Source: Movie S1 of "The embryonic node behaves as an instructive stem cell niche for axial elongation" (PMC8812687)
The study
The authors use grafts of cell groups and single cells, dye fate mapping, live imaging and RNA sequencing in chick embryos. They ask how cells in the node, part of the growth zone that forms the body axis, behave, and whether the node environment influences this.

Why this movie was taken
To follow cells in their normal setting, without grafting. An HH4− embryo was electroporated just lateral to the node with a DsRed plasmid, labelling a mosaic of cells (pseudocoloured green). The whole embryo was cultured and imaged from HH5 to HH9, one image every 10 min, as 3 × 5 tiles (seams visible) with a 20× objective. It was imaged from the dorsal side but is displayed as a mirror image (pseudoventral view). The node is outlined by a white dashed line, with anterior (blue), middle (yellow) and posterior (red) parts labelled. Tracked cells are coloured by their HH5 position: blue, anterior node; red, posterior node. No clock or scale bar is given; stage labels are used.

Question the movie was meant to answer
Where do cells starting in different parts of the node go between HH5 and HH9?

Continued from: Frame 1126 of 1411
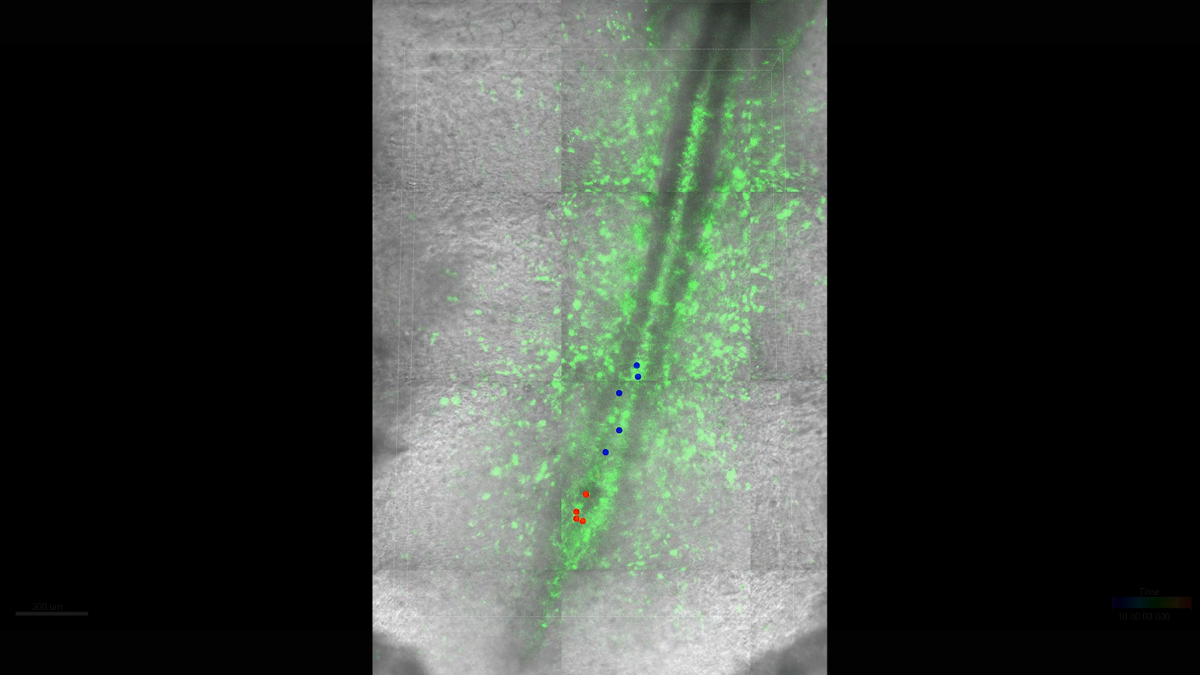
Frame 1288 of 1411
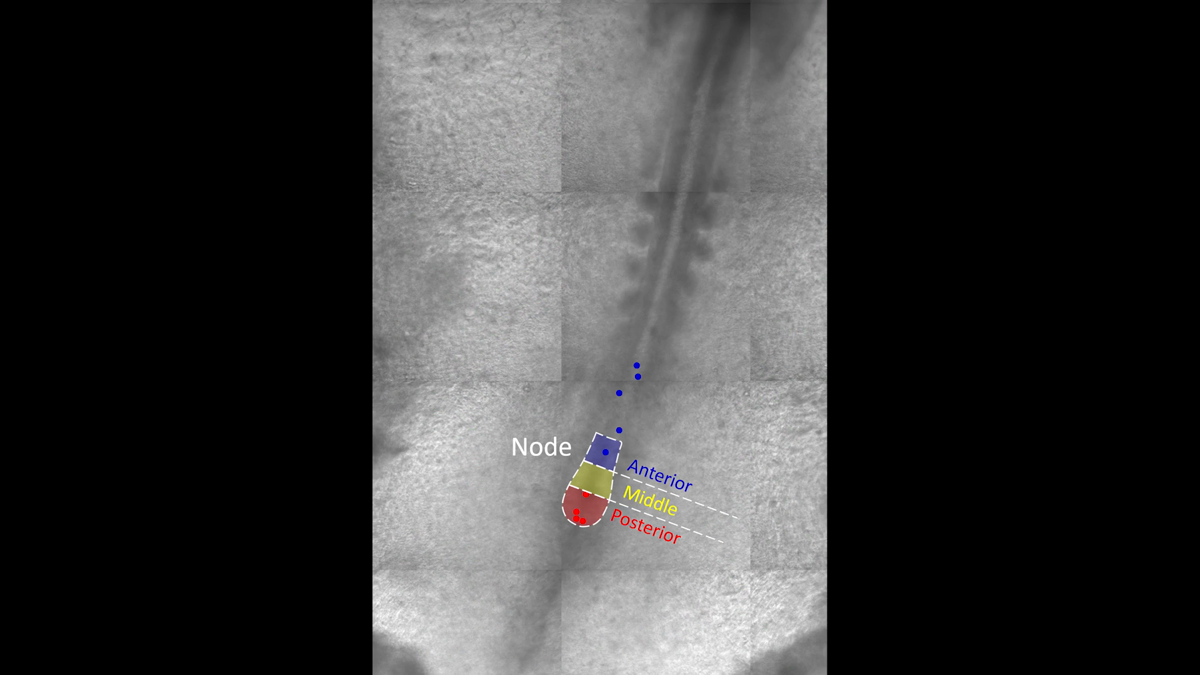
The embryo is still at the same endpoint and no cell moves; removing the DsRed signal exposes somites it had obscured, about four or five along the clearer side. They have segmented from paraxial mesoderm beside the closing neural plate or tube.

The node outline now tests where the cells ended. Three posterior cells lie in the posterior node and the lagging one at its border with the middle part, so all four are still resident and that lag was not exit. Of the five anterior marks, four lie ahead of the node along unsegmented axis, behind the last visible somite, and the most tailward one lies in the anterior node. One of those four is probably the sixth cell's last-followed position at about 7.6 h. The most headward cell, unmarked here, ended about 200 µm farther ahead, near the last visible somite. Counting only cells followed to 10 h, four anterior cells have left and one remains; the leading pair is split, one just outside the node and the other inside.

Anterior cells therefore mostly leave in sequence, probably into notochord or floor plate, whereas posterior cells stay. The sparsely labelled pocket falls within the node, but that does not establish it as the pit.

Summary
Over 10 h by the movie's clock, from HH5 toward HH9, the chick embryo builds its axis from head to tail. The node regresses while the tissue ahead of it narrows and lengthens. At HH5, the DsRed domain around the node is about 500 µm wide. By about 6.6 h, its anterior part has become a midline rod about 90 µm wide, probably notochord or floor plate, consistent with convergent extension.

Anterior and posterior node cells start about 55 µm apart along the axis. By 6.6 h, the anterior group has moved 400–600 µm tailward and roughly tripled in length. The most headward cell then stops by about 7.5 h and two more slow by about 8–9 h, while the leading pair is still moving near 10 h, so the five cells followed to the end are strung over about 500 µm. The four posterior cells stay grouped, narrow toward the midline and travel about 1 mm with the node. At 10 h, about four or five somites flank the neural plate or tube on the clearer side, and the regressed node lies well tailward of them.

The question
The movie answers this clearly for the tracked cells, but only partly for the node as a whole. Frames 334–358 show the starting positions, 508–691 the anterior tracks and 697–1045 the posterior tracks. Frame 1288 gives the decisive endpoint. Of five anterior cells followed to 10 h, four lie in the axis ahead of the node and one remains in its anterior part. All four posterior cells remain, three in the posterior part and one at its border with the middle part.

Six anterior cells were tracked at first. The sixth track ends at about 7.6 h, beside the leading pair, so that cell's fate is unknown. The five anterior marks in the final anatomical view are not the same five cells: the most headward one is missing, and an extra mark sits near the sixth cell's last-followed position. No middle-node group was followed, the view cannot separate tissue layers, and nothing here tests whether the node environment imposes these behaviours.

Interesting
1. Posterior cells speed up from about 70 to 110–120 µm per hour, while most anterior cells slow in turn. Regression may accelerate as the axis extends. I am fairly sure of the speeds in the image frame, but not the cause. Measuring cell speed relative to neighbouring tissue in more embryos, with and without blocking cell intercalation, would test this.

2. Posterior cells converge but barely string out, and no division is visible among them in 10 h. They may be held by adhesion or a slow cell cycle, or simply carried together. The grouping is clear; the mechanism is a guess, and the tracks could miss a division. Nuclear and cell-cycle reporters, plus altered cadherin levels, could separate these explanations.

3. Most flanking labelled cells drift headward, about 20–50 µm per hour on both sides, and from about 6 h the anterior midline rod does too, while the node goes tailward. The axis therefore lengthens in both directions, and the most headward anterior cell, once it has stopped, joins the headward drift slightly. Other work describes the cranial end moving opposite to the node, driven by convergent extension (PMC13192143). I am fairly sure of the direction, from short tracks of many cells, but not whether mesoderm migrates or is carried. Tracking cells alongside labelled extracellular matrix would distinguish these.

